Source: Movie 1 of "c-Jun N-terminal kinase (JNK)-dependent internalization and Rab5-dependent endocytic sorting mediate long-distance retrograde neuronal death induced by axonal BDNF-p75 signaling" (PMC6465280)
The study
The authors grow sympathetic neurons from the superior cervical ganglia of newborn rats in microfluidic chambers that separate cell bodies from axons. They ask how p75 behaves in axons exposed to the neurotrophin BDNF, and what this means for the neurons.

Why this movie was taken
It is the condition without BDNF, paired with a second movie made with BDNF. The axon compartment was given MC192, an antibody against the extracellular part of p75, coupled to quantum dots, for about 4 h at 37 °C (the methods say 3 h), then filmed live on an inverted fluorescence microscope. Single greyscale panel; bright spots are quantum-dot label marking p75. The axons themselves carry no separate marker, and the frames do not say which side the cell bodies are on. The printed clock runs from 0 to 120 s over 121 frames, about 1 s apart. No scale bar is visible.

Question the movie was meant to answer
Without added BDNF, how many p75-labelled spots are there in the axons, and do they move, in which direction and how fast?

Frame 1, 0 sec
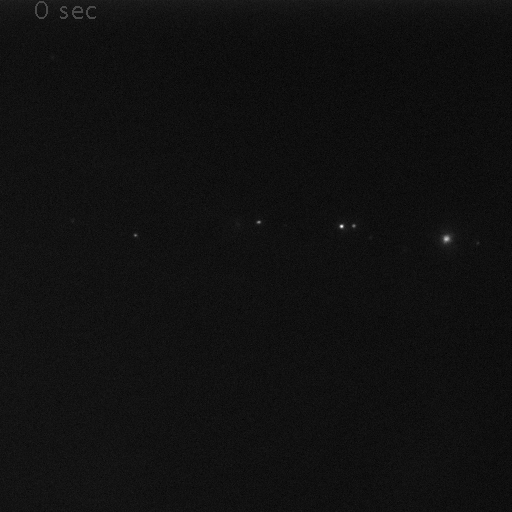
Sympathetic neurons from newborn rat send long axons into a separate chamber, and those axons carry p75, a neurotrophin receptor, in their plasma membrane. From other work, p75 is taken up more slowly than Trk receptors; after ligand binding in sympathetic neurons it was reported to avoid lysosomes and enter recycling endosomes or multivesicular bodies (PMC7373242). Some is hauled by dynein along microtubules to the cell body, where its signalling can influence survival. BDNF binds p75. Sympathetic neurons have usually been thought to lack full-length TrkB, although one study detects it in neonatal and cultured superior cervical ganglion neurons (PMC5504415). This movie asks how much p75 is taken up and transported when no BDNF is added.

After hours of exposure to MC192 quantum dots, the axons hold only sparse labelled p75: about five distinct spots and a few barely visible ones. Nearly all lie along one shallow line, as expected if they sit on a single axon or thin bundle, although the axon itself is unlabelled. Two spots lie close together but resolved, and a larger, haloed one is probably a receptor cluster, a multi-dot organelle or an out-of-focus spot. The antibody marks p75 on the surface and in endosomes alike, and being bivalent may itself cluster receptors. One frame cannot separate these pools; sustained directed runs would point to motor-driven carriers.

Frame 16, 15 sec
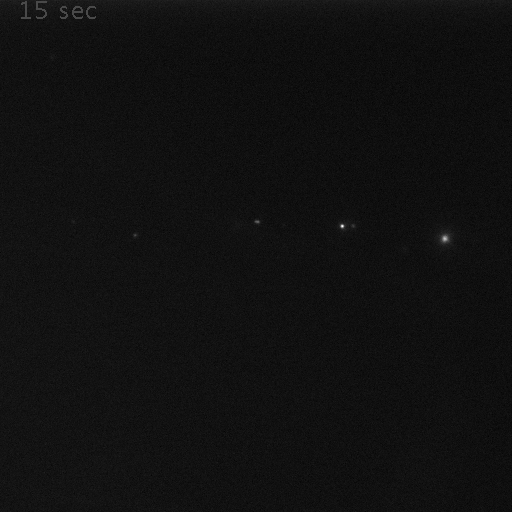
Over these 15 s most of the labelled p75 stays put: no clear spot makes a long run along the axon. The close pair remains resolved, its gap narrowing by about a tenth, and the haloed spot creeps only slightly toward the pair. These could be p75 in endosomes that are tethered or paused, or receptor held at the surface; lack of movement cannot tell the two apart.

The exception is a small, sharp spot beyond the haloed one. It blinks on and off and wanders: it comes closer to its larger neighbour by about one pair-gap until 7 s, lies farther out again at 9–10 s, then is closer at 11–12 s, and is not visible at 15 s. Reversals like these fit p75 diffusing in the membrane or a loosely held vesicle better than a motor pulling one way, though the gaps leave its track uncertain.

The spot on the other side of the pair brightens, dims and looks elongated, probably because two or more quantum dots blink within one small structure. Several faint spots flicker too, so their loss is not evidence of receptor degradation or departure. The haloed spot is steadier, favouring many dots in one cluster or organelle.

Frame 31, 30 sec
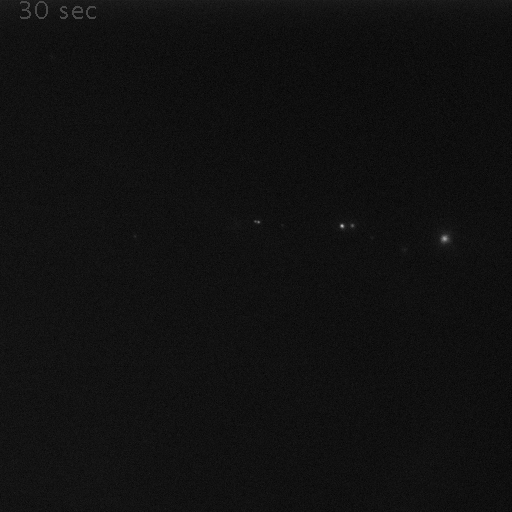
Without added BDNF, a small p75-labelled structure separates from the haloed cluster on the side facing the pair. It shows as a bulge on the cluster's edge from about 16 s, stands clear by 21 s and moves away until 26 s, covering a little over one pair-gap in 5 s, then stops. A short motor-driven excursion would fit, for instance a vesicle leaving a larger organelle, but a structure merely passing behind the cluster's halo and out again would look the same.

It is not the wandering spot beyond the cluster having passed through: that spot is still on its own side at 18 and 29 s, after the other has emerged. At least two small p75 structures therefore move near the cluster.

The axon keeps the rest of its labelled p75 in place: the close pair, the haloed cluster and the outlying spot hold position to within about a spot's width. From other work, NGF carriers in sensory axons average roughly 0.7 µm/s (PMC4148448), so 15 s of steady pull should have produced an obvious run. These receptors are probably tethered, paused or held at the surface.

The elongated structure now resolves into two dots, supporting more than one quantum dot there, in one organelle or two neighbours. Faint spots flicker at nearly fixed sites, fitting blinking better than arrival or loss of receptor.

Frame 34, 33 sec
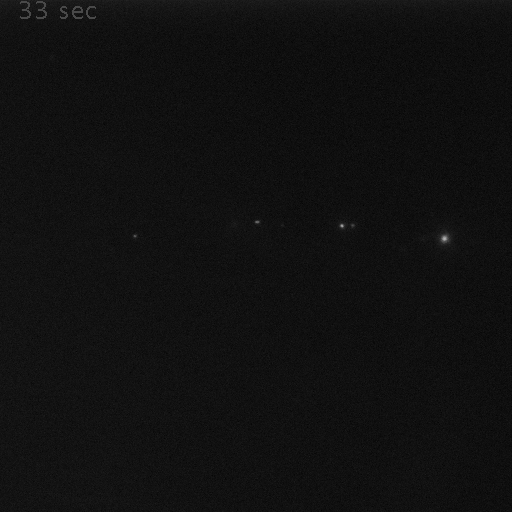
Without added BDNF, the axon's labelled p75 remains parked: over these 3 s the close pair, the haloed cluster, the two-dot structure and the outlying spot stay in place, and none begins a run. This is too short to rule out a pause between runs, but it extends the earlier immobility.

What changes is mostly quantum-dot emission. The outlying spot brightens without moving, so this need not mean more receptor. The two-dot structure alternates between resolved dots and a single elongated spot, probably as dots blink, though slight jostling within or between organelles is possible.

The dim spot that moved out from the haloed cluster is visible again at 31–33 s, almost exactly where it stopped at 26–28 s. It has therefore gone from moving to parked, as a carrier does when its motors disengage or it meets a tether. Two other faint sites nearer the pair fade in place at the same time; they are separate from it and fit blinking.

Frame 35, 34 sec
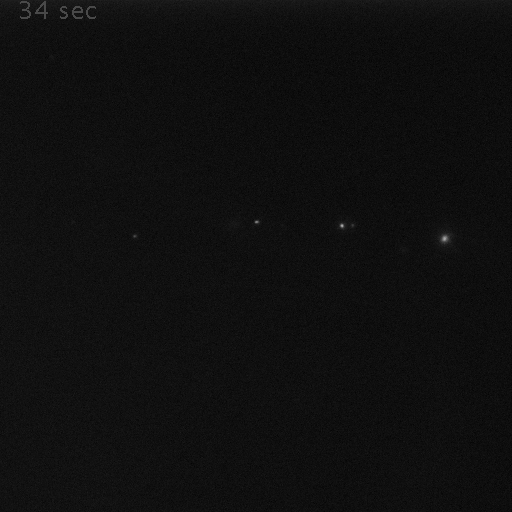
The axon's labelled p75 does not visibly move in this second. The close pair, the haloed cluster, the two-dot structure and the outlying spot all keep their places, so none of these receptors has begun a motor-driven run.

The outlying spot dims again where it stands, which supports reading its earlier brightening as quantum-dot emission, not receptor gain. The weaker member of the pair also dims, and the two-dot structure looks more compact.

Beside the haloed cluster, the dim spot that had stopped there is no longer discernible. A diffuse one farther toward the pair, slightly off the line, is a little clearer, but it has flickered at that place since early in the movie. The change is therefore better explained by two separate structures varying in brightness than by one carrier jumping between them. The diffuse site may be p75 label lying out of focus, perhaps on another axon.

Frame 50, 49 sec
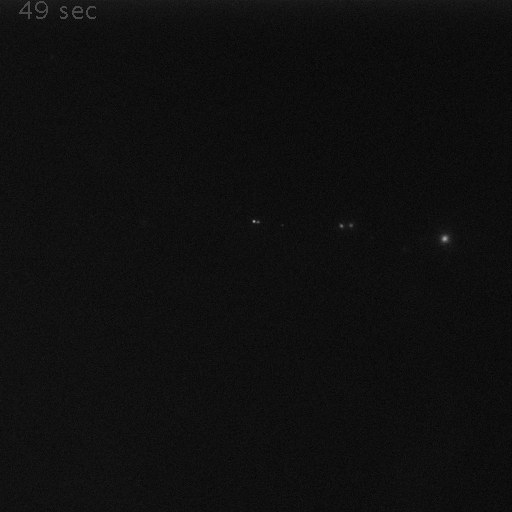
One p75-labelled structure makes a sustained run along or beside the axon, the best evidence so far of transport without added BDNF. A faint, diffuse spot just beyond the two-dot structure stays parked until about 37 s, then abruptly heads away from the pair toward the outlying spot. It covers nearly one pair-gap per second until 44 s, then about two-thirds of that pace, and by 49 s lies near the outlying spot, slightly off its line. In all it covers about the distance between the two-dot structure and the pair. A sudden start from rest followed by one-way progress favours a motor-driven carrier over blinking sites or a drifting particle. Its blur suggests it is out of focus, perhaps in a neighbouring axon. Without knowing where the cell bodies lie, dynein and kinesin cannot be told apart.

The dim spot that left the haloed cluster is visible again from 39 to 48 s where it had stopped, so it is still parked.

The brighter p75 label also stays put. The outlying spot fades in place, is dark at 46 s, flashes back at 47–48 s and is dark again at 49 s; this is quantum-dot blinking, not departure. The pair becomes nearly equal in brightness, and the two-dot structure resolves again.

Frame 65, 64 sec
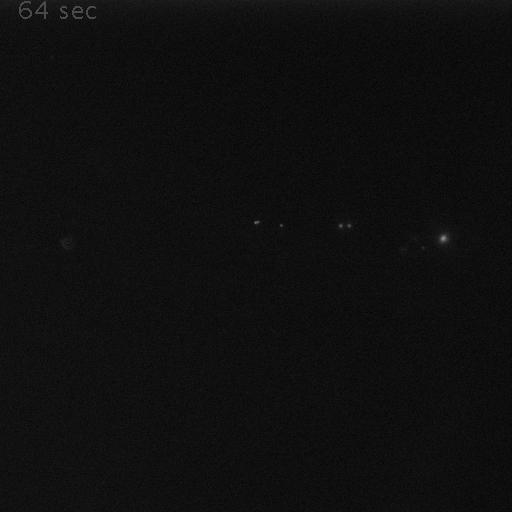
The moving p75-labelled structure keeps going one way, which strengthens the case for motor-driven transport without added BDNF. From 49 to 64 s it travels farther from the pair, adding nearly the distance it had already covered. It moves fastest until 52 s, about one pair-gap per second, then slows to less than half that by 57 s, and has almost stopped by 62–64 s, perhaps because its motors are pausing. Its path also bends, swinging away from the line of spots after 57 s as if following a curved axon. It sharpens to a bright point at 59–60 s, then spreads into a faint ring. This means it crossed the focal plane, so the ring is defocus, not a swollen organelle. The carrier may be following an axon that rises or dips; a particle drifting through the medium would also change depth, but would not readily explain the long rest before its start.

Beside the haloed cluster, the parked dim spot begins to creep toward the pair: it advances by nearly one pair-gap between 52 and 56 s, then slips back by about half of that by 60 s. A second, sharper dot lights up next to it from 60 s.

The other labelled receptors stay parked, with the pair's members shifting by less than a spot's width. The outlying spot flashes on briefly several times in place, and the faint site between the pair and the two-dot structure reappears; both fit blinking.

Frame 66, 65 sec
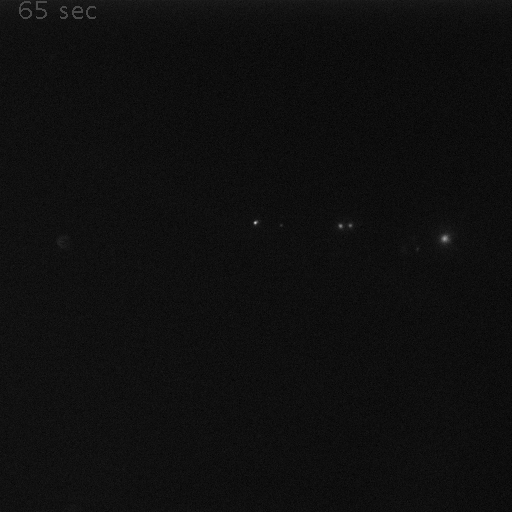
The traveller, probably a p75 carrier, has not stopped for good: its defocused ring shifts again in the same direction, away from the pair, by a little under half the gap between the pair's members. One second cannot separate a renewed motor-driven step from continued slow drift, and the persistent ring means it remains out of focus.

A second p75-labelled structure may also be moving. The dim spot beside the haloed cluster now lies farther from the cluster and closer to the pair, by roughly two-thirds of the pair's spacing, which is the same direction as the traveller. A short motor-driven step would fit, but so would one site going dark as a neighbour lights up, and two other faint sites nearby fade at the same time.

The main labelled receptors stay parked, apart from shifts smaller than a spot's width. The two-dot structure becomes compact and brighter while the faint spot between it and the pair dims in place, probably through quantum-dot blinking.

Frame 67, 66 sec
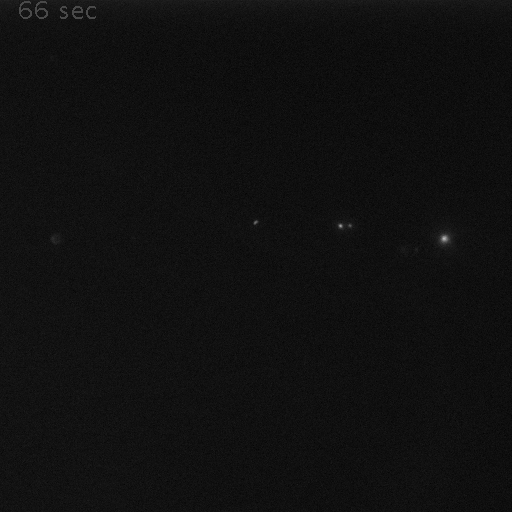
The traveller, probably a p75 carrier, picks up speed again without added BDNF. Its ring moves farther from the pair by roughly three-quarters of the gap between the pair's members, a little under double the previous second's step. A near-stop followed by two growing steps in the same direction fits a motor-driven carrier resuming after a pause, and makes slow passive drift less likely, though flow in the medium is not excluded. The ring also looks a little tighter, so the carrier may be coming back toward the focal plane.

The possible second mover does not continue in this second: the sharp dot beside the haloed cluster dims almost where it was. The diffuse site next to it becomes slightly clearer, but both are visible at once and in different places, so that brightening cannot account for the dot's step at 65 s. A real short step followed by rest, or a neighbouring dot switching on, both remain possible.

The other receptors stay parked. The two-dot structure dims and elongates, the faint spot beside it drops out, and one member of the pair dims, all fitting quantum-dot blinking.

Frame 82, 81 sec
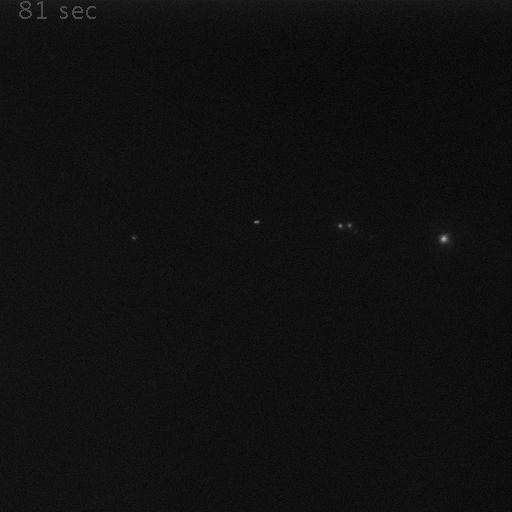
The traveller, probably a p75 carrier, keeps the same heading without added BDNF and leaves the field, strengthening the case for motor-driven transport. It speeds up between 68 and 71 s, tightening into a sharp point as it returns to focus, and by 74 s is only a trace at the edge. Its changing speed and depth fit a carrier on an undulating axon, though flow in the medium is not excluded.

A second carrier sets off in the same direction. The dim spot that had been creeping beside the haloed cluster has advanced farther by 70–72 s; a similar spot lies ahead of it at 75 s, then advances each second to 79 s and sits almost beside the pair at 81 s. It is probably the same structure, released after nearly a minute of rest, though it is not seen at 73–74 s. At 78 s it passes the faint stationary site between cluster and pair, and the two are visible side by side, so that site's blinking does not explain the run.

The sharp dot next to the cluster behaves differently. It steps toward the pair until 71 s, then turns and moves back toward the cluster by about two pair-gaps by 75 s, and reverses once more by 79 s. Such wandering fits p75 diffusing in the membrane or a loosely held vesicle better than a directed carrier.

The outlying p75 comes back on by 68 s at the same place and stays put, consistent with blinking. The faint site beside the two-dot structure also flickers in place, and the brighter receptors remain parked.

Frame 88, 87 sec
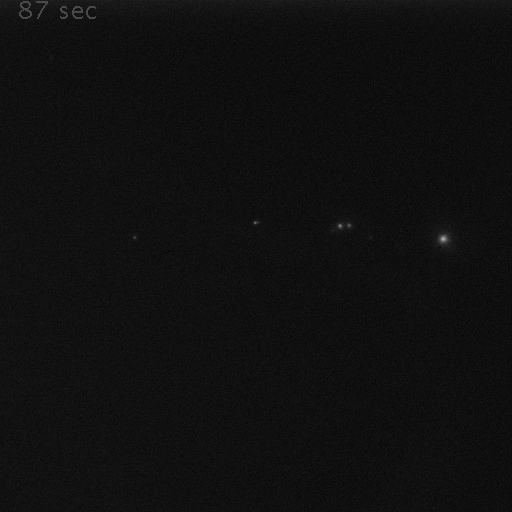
A second p75-labelled structure does appear to be travelling without added BDNF, in the same direction as the first. The diffuse patch beside the pair at 81 s lies alongside the nearer member by 82 s and near the farther one by 83 s, advancing roughly four-fifths of the pair's gap each second. A faint patch is just past the pair at 85 s, then lingers there to 87 s, perhaps slipping back slightly, as if its motors had paused. These ordered steps strengthen the earlier case for a carrier over blinking neighbours, although it is hard to follow at 84 s.

The pair holds its place as the patch passes slightly off its line, so the carrier probably runs in a neighbouring axon or on a separate track. The faint site between the pair and the haloed cluster flickers in place throughout, so it is not this carrier. The other labelled receptors stay parked; the two-dot structure brightens compactly at 84 s, then dims, consistent with quantum-dot blinking.

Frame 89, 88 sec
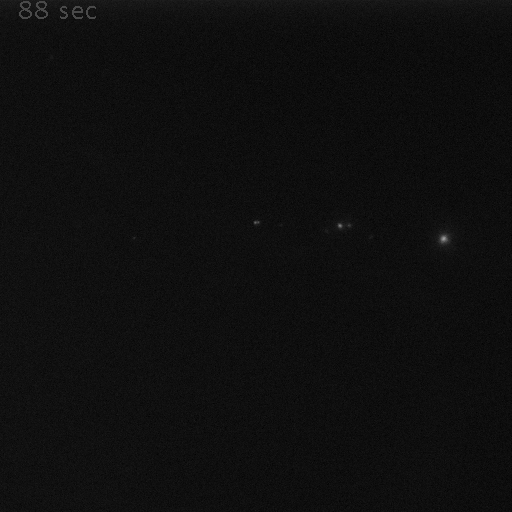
The second p75-labelled carrier probably sets off again without added BDNF. The faint patch that had lingered just past the pair now lies farther from it, by roughly two-thirds of the gap between the pair's members, in the same direction the first traveller took. Its earlier steps were about four-fifths of that gap per second, so a pause followed by renewed movement at nearly the same pace fits motors re-engaging on a track. It also suggests that any slip back was brief. This is a single one-second step by a very dim structure, so a neighbouring site lighting up is not excluded; continued progress toward the two-dot structure would settle it.

The other labelled receptors stay parked. The pair's member nearer the haloed cluster dims, the outlying spot dims, the two-dot structure resolves into nearly equal dots, and the faint site beside it reappears, all consistent with quantum-dot blinking. That faint site lies well ahead of the patch, so it is not the carrier.

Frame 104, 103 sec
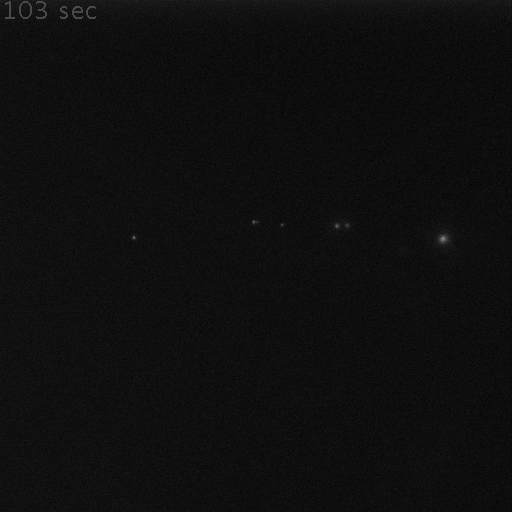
The second p75-labelled carrier does not confirm its restart. The faint patch just past the pair shifts back by 89 s, hovers there with small back-and-forth steps until 93 s, then is lost. It never appears nearer the two-dot structure in this interval, so the step at 88 s was probably part of this jitter, as expected of a carrier that is stalled or held by opposing pulls. It may then have blinked off, left focus or moved on unseen.

The pair's members creep away from the haloed cluster by roughly a quarter of their gap. They do not move in step: their spacing narrows by 93 s and widens again by 96 s. This fits two separately tethered structures being jostled, far short of a transport run.

The outlying p75 vanishes at 93 s and returns in place by 96 s, and the site beside the two-dot structure sharpens where it was, both consistent with quantum-dot blinking. At 103 s a diffuse patch lies between the haloed cluster and the pair, off their line. It occupies the same place as the diffuse site seen there since early in the movie, only dimmer, so it is stationary, out-of-focus label and not a new arrival.

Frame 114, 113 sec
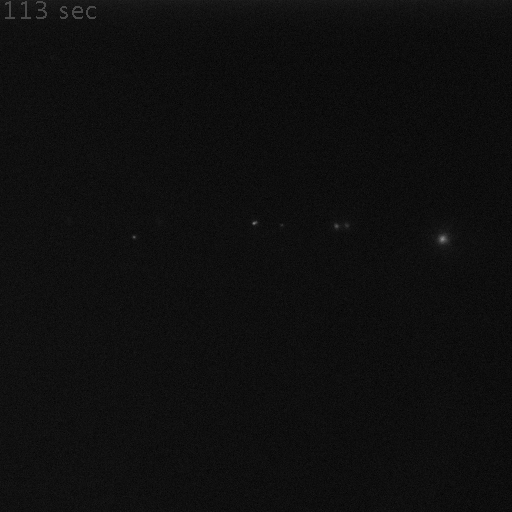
A further p75-labelled carrier probably runs through the axons in these 10 s without added BDNF, in the same direction as the earlier ones. A very faint, diffuse patch lies just beyond the two-dot structure at 109 s; a blurred one is well past it at 112 s, and at 113 s it is about one pair-gap farther on, toward the outlying spot. That is about one pair-gap per second or slightly more, much like the first traveller, and it follows the same line. It is not seen at 110 or 111 s, so joining these sightings is an inference, and its blur suggests it is out of focus.

Beyond the haloed cluster, a dim sharp spot shows at 111 s and lies nearly one pair-gap farther from the cluster at 112 s, then is lost. A short outward shift like this fits a wandering receptor or vesicle, not transport along the line.

The brighter receptors remain parked, so without BDNF most labelled p75 in this field stays held while movement is rare. The diffuse site between the haloed cluster and the pair flickers at its old place. The outlying spot drops out at 105 and 108 s but returns in place each time, and the two-dot structure merges into one compact spot by 110 s, then looks elongated at 113 s; both fit quantum-dot blinking.

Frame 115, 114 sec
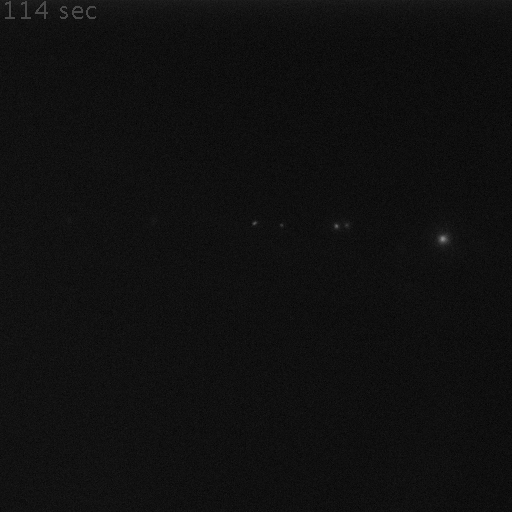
The faint p75-labelled patch between the two-dot structure and the outlying spot keeps moving without added BDNF. It now lies farther from the pair, by roughly half the pair's gap, in the same direction as the first traveller. With the sightings at 109, 112 and 113 s this makes an ordered, one-way series, which favours a motor-driven carrier in an out-of-focus axon over flicker. The step is smaller than the one before, so it may be slowing. It could be the second carrier, lost just past the pair after 93 s: reaching the far side of the two-dot structure by 109 s would have taken about seven-tenths of a pair-gap per second, close to its earlier pace. That passage was not seen, so the link is only a guess.

The outlying spot goes dark within this second. It has dropped out and returned in place before, so blinking of one or a few quantum dots is likelier than departure. The two-dot structure dims, while the faint site beside it brightens slightly in place. The pair and haloed cluster stay parked.

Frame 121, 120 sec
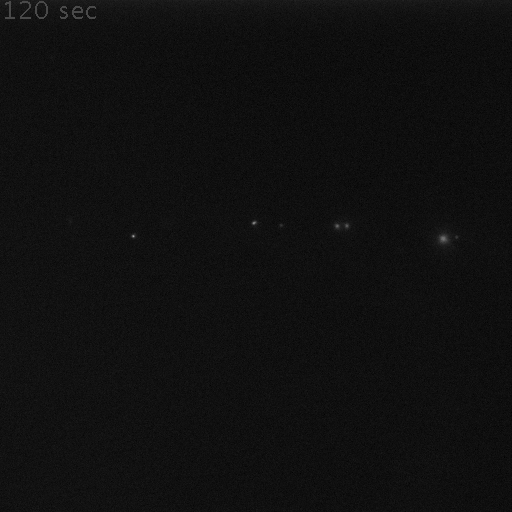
Without added BDNF, the third p75-labelled carrier stops. Its patch holds one place between the two-dot structure and the outlying spot from 114 to 119 s, varying in brightness, and at 120 s a fainter, ring-like patch lies about one pair-gap back toward the two-dot structure. Only the first traveller, passing through, had shown label at that place before, so this is better read as a carrier that ran and paused than as a stationary site. The backward shift rests on a single frame.

A small, sharp spot is also creeping beyond the haloed cluster. It appears at 115 s and by 119 s has shifted toward the cluster and across the line of spots, about one pair-gap in total and roughly a quarter of the carriers' pace, then holds at 120 s. A similar spot stepped the other way at 111–112 s, so wandering, by membrane diffusion or in a loosely tethered endosome, fits better than a directed run.

The outlying p75 returns in place by 116 s, again fitting blinking.

Over two minutes, then, most labelled p75 stays parked. One structure clearly travels, and a second and probably a third do too, all in the same direction; which way the cell bodies lie remains unknown.

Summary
Sympathetic axons carry p75 at their surface. From other work, axons also internalise p75 into endosomes, which may stay local or ride microtubule motors. MC192 quantum dots mark both pools, so only sustained runs point to motor-driven carriers. Without BDNF, the axons held little label, mostly along one line, and the close pair, haloed cluster, two-dot structure and outlying spot stayed parked for 120 s apart from small shifts. Many flickers and disappearances in place fit quantum-dot blinking, not receptor gain or loss. The clearest mover left the neighbourhood of the two-dot structure at 37–38 s, slowed almost to a stop at 62–64 s, resumed at 65–66 s and left the field around 74 s. A second, fainter structure emerged beside the haloed cluster at about 16–26 s, rested, crept from about 52 s, and ran past the pair by 75–85 s, then stalled until it was lost after 93 s. A probable third ran beyond the two-dot structure at 109–114 s and stopped. Small sharp spots on either side of the haloed cluster wandered back and forth without net travel.

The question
The movie answers partly. It shows about five distinct labelled spots and a few faint ones (0 s), each possibly containing several receptors. Most do not travel (compare 0, 34, 66, 88 and 120 s). One structure clearly moves (38–74 s, a defocused ring at 66 s), a second does so in stages (21–26 and 75–85 s), and a third probably does (109–114 s). All head from the haloed cluster's side toward the outlying spot's side; without the cell-body side, this movie alone cannot tell retrograde from anterograde. The first averages about two-thirds of the pair's gap per second including its pause, and up to about one gap per second while running; the second runs at roughly 0.7–0.8. Without a scale bar these are only relative speeds. In the paired BDNF movie, at least ten runs cross the field, essentially all toward one side, which the authors call retrograde; this is the same image direction as here. If both were mounted alike, the runs here are probably retrograde too. Steps there are of similar size, so BDNF appears to raise the number of carriers more than their speed, though one field each cannot establish that.

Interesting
First, the runs share one direction without added BDNF. This could be basal p75 transport, or uptake driven by endogenous ligand or by the bivalent antibody. I am fairly sure of the first two runs, less of the third. The third may be the second resuming unseen. Test with ligand-blocking reagents, monovalent Fab label, a dynein inhibitor and known axon orientation.

Second, p75 label here shows two kinds of motion. Carriers rest for tens of seconds and then run one way, whereas the sharp dot next to the haloed cluster reverses repeatedly between 67 and 79 s, with no net progress. The wanderers may be surface p75 diffusing in the membrane, or loosely held vesicles. I am fairly sure of the reversals, unsure of the cause. Test with acid washing or surface quenching, and faster imaging.

Third, the haloed cluster never blinks off, unlike the outlying spot, and a carrier emerged beside it. It probably holds many dots, perhaps in an organelle from which carriers leave, or in an antibody-clustered surface patch. After ligand binding, p75 in sympathetic neurons was reported to favour recycling endosomes or multivesicular bodies over lysosomes (PMC7373242). I am moderately sure of many dots, unsure of location. Test with Rab11, CD63 and LAMP1 co-labelling.

The parked spots all end slightly displaced in the travellers' direction, the pair most. Stage drift may explain the shared part, but not the narrowing of the pair's gap by about a fifth, most of it in the first 20 s.

